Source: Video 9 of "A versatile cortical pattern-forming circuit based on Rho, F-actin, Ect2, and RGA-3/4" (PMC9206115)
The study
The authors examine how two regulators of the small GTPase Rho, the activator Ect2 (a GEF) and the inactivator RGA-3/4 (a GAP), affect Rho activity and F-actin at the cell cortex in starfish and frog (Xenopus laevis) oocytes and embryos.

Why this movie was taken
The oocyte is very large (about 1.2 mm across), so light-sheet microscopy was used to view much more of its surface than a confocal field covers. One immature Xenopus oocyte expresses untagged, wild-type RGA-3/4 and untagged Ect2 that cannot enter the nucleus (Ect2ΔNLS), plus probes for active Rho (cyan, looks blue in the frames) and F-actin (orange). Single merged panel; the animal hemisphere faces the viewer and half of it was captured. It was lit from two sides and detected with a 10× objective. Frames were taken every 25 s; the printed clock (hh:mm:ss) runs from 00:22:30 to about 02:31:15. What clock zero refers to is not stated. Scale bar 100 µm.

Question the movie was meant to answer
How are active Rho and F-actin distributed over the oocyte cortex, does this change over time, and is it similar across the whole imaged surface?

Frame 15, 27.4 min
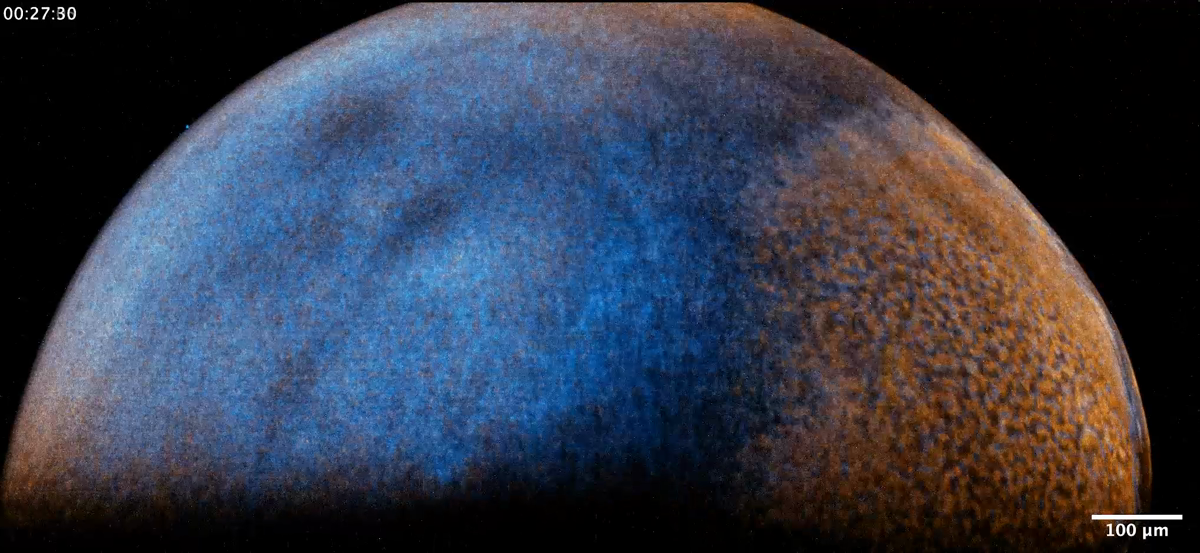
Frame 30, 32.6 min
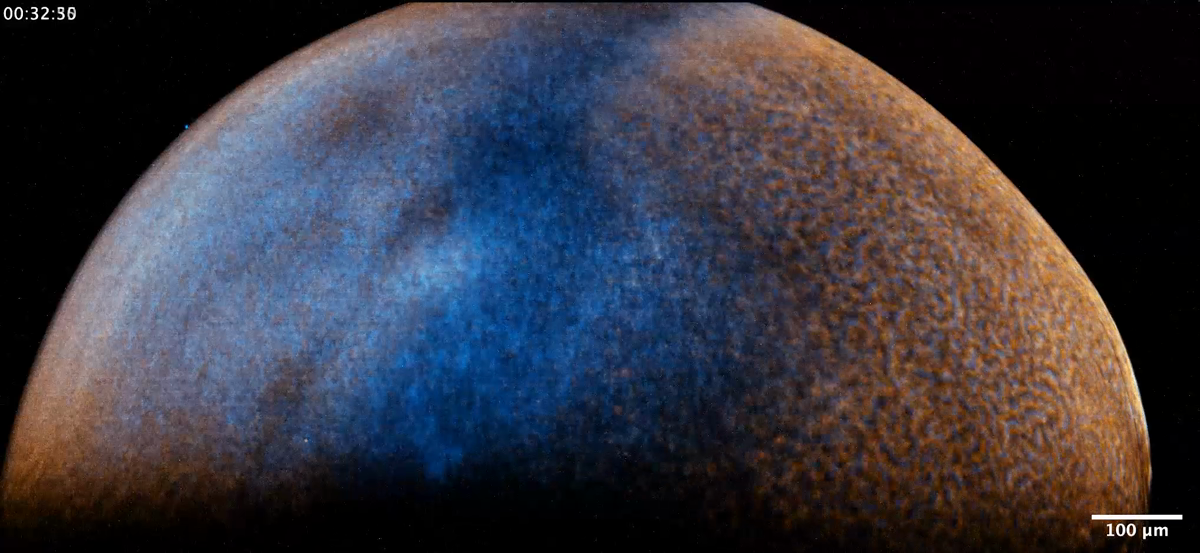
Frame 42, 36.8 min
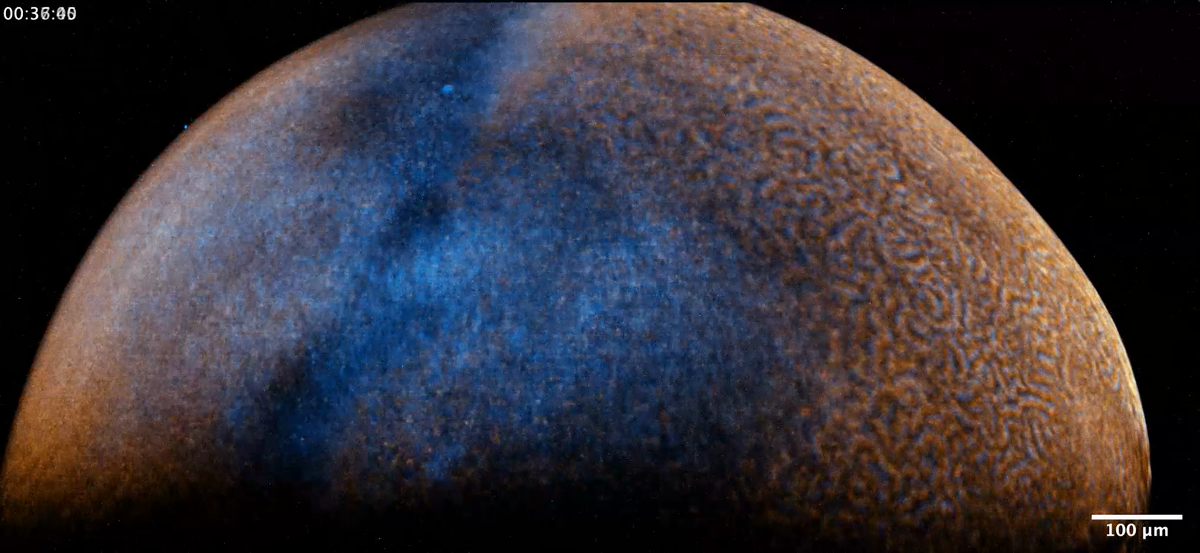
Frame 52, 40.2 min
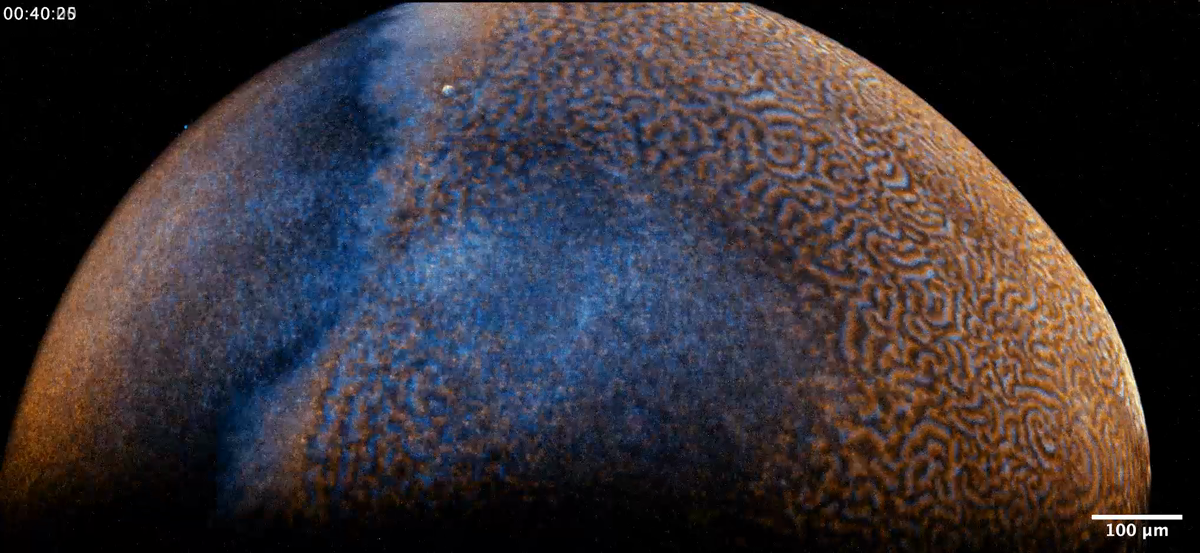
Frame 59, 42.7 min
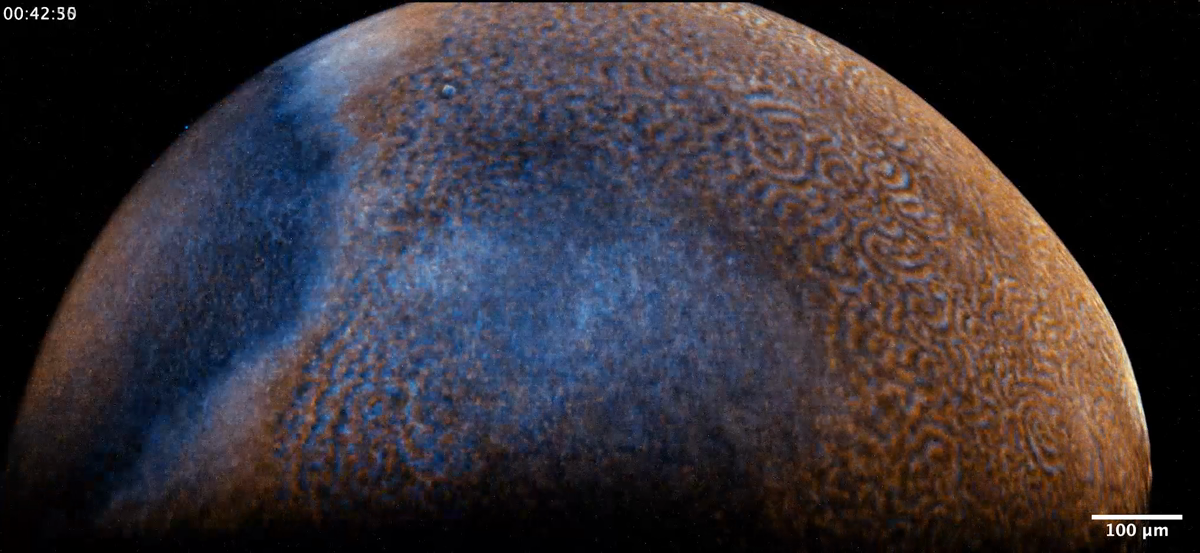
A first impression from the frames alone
A wave of F-actin and Rho loss crosses the cortex about five minutes before ignition. Seen: before each region outside the centre switches on, F-actin falls by roughly three quarters or more and the Rho probe by about a third to more than half. Rho starts down earlier. The delay from F-actin half-loss to ignition stays near five minutes after about 30 min, whether the front is slow or fast. Clearing can outrun the front, so it is not just the front's leading edge. Established: actin-recruited RGA-3/4 would explain Rho falling after actin rises, but not a joint fall ahead of activation. Inference: a separate upstream signal may first dismantle the resting cortex, removing RGA-3/4 docking sites, and then permit Ect2-driven ignition after a fixed delay. The background does not mention such a two-step reset.

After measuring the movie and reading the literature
Cortical actin clears five minutes before waves ignite
In one frog oocyte, filmed through one switch-on event, a band of actin loss with falling Rho signal sweeps once across the visible surface, and most places it crosses begin lasting Rho and actin waves about four and a half to six minutes later; what causes the clearing, and whether ignition needs it, is untested.

The cause of this event cannot be tested here: there is one oocyte, one onset, no perturbation and no marker for RGA-3/4, Cdk1, calcium or membrane. None of 4 other movies opened shows an onset.

An immature frog oocyte normally has a quiet cortex. With extra Ect2 and RGA-3/4 it makes Rho and F-actin waves everywhere, which is what the paper reports from this movie. The movie also catches the cortex switching on, which the passages and figures I read do not describe; Fig. 4F shows a later frame.

What is seen: switch-on spreads once, right to left, between about 23 and 48 min. Ahead of it runs a dark band in the F-actin channel. A dip followed by ignition was measured in 3,264 of 3,865 blocks. Displayed F-actin falls by a median 75%, and ignition follows half-loss by a median 4.66 min (IQR 4.37-5.13). Median delay is 4.5-4.8 min in all seven speed bins from 10-20 to 120-300 um/min, though the fastest has only 10 blocks. The trough is deeper and slower than later wave troughs. Texture kept in 125 of 136 patches, strain under 1% and unequal channel loss make an optical or stretching cause unlikely.

What speaks against a simple reading: the delay is not strictly constant. It is 5.1-5.7 min in the centre, correlates weakly with speed (-0.17), and fast fronts occur mainly at the late left side, so speed and place are confounded. Values at the far right are cut off by the movie start. Rho falls by a median 37%, but its half-loss leads ignition by anything from 2 to 10 min. In at least a quarter of later blocks F-actin reached half-loss first.

Meaning, by inference: Rho is lower after the F-actin fall than before it in 98% of 2,248 blocks. Removing actin alone should raise Rho, as latrunculin does in starfish (Video 4 caption), so actin being dismantled first fits poorly. One cue lowering both, or Rho leading in most places, fits better. A near-flat delay argues against something diffusing ahead of the front and favours a local sequence started by a cell-scale cue. A first large swing of the circuit itself remains the main rival; my simulation did not oscillate and tests nothing.

Nearest known is the starfish contraction wave at 42 um/min, which lacks the prior F-actin trough in the passages read. Decisive tests: raw data with a membrane marker, tagged RGA-3/4 through onset, actin stabilised ahead of the front, and more oocytes.

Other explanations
1. First large swing of the Ect2/RGA-3/4/F-actin circuit crossing threshold as expression rises, no separate signal. For: on the left F-actin rises, Rho falls, F-actin falls, Rho fires. Against: trough deeper and slower than later cycles. My run of the published equations did not oscillate, so it tests nothing. About 0.3.
2. Cdk1/meiotic or other cytoplasmic trigger wave. For: median front 35 um/min, near the starfish contraction wave at 42. Against: oocyte described as immature, no marker, speed varies several-fold. About 0.2, overlapping with the main explanation as its cue.
3. Depletion or inhibition diffusing ahead of the ignition front. For: clearing always lies ahead. Against: delay almost flat across speed bins; confounding of speed with place keeps it alive. About 0.15.
4. Calcium or wound wave. Fast egg calcium waves are roughly ten times quicker (established knowledge, not looked up). About 0.05.
5. Optical: focus, pigment, shadow, bleaching, display scaling. Against: texture kept in 125 of 136 patches, channel-unequal loss, sharp local recovery. About 0.05; no membrane marker to exclude it fully.
6. Stretching ahead of a contraction: strain under 1%. Under 0.03.

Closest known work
Nearest opened: PMC5636809 (by keyword), the starfish surface contraction wave: one cell-scale Rho/myosin band at 42 um/min guided by a Cdk1 gradient. Same: single cell-scale Rho front at similar speed. Differs: maturing starfish oocyte, contraction band, no preceding F-actin trough in the passages read. Left as new: the F-actin trough with falling Rho ahead of ignition, and its nearly speed-independent delay, in one Xenopus oocyte.
PMC9206115 (source, opened in parts): same movie and circuit; RGA-3/4 trails Rho by about 18 s in established waves; onset not described in parts read.
PMC12324453 (opened by keyword): artificial cortex from frog egg extract; a once-only travelling Rho/F-actin front, then standing oscillations; Rho appears about 40 s before actin on a bare bilayer; no prior loss. It cites Landino 2021, which the search did not return.
PMC10918254 (opened by keyword): wounding freezes waves in frog embryos; no clearing then ignition. It cites Swider 2022 (cell-cycle control of excitability), which the search did not return.
PMC11237086 (opened by keyword): mitotic and apoptotic trigger waves in extract; cortex not imaged; no speed value in passages returned.
PMC8484676, PMC4905281, PMC7044060, PMC3832532: not opened, abstract openings only.

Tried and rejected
Focus loss, stretching, drift, bleaching, splicing and display scaling tested; none explains the band, but there is no membrane marker. Ordinary wave trough rejected on depth and duration. Diffusion from the ignition front disfavoured, not excluded. Model run from extracted equations and Table S1 gave no oscillation; its simulated extra actin disassembly left Rho almost unchanged, but in a saturated state, so it is not evidence for or against. 'Rho always falls first' rejected: at least a quarter of blocks show F-actin half-loss first. 'Joint clearing at a fixed Rho lead' rejected. First motion script failed and was rerun.

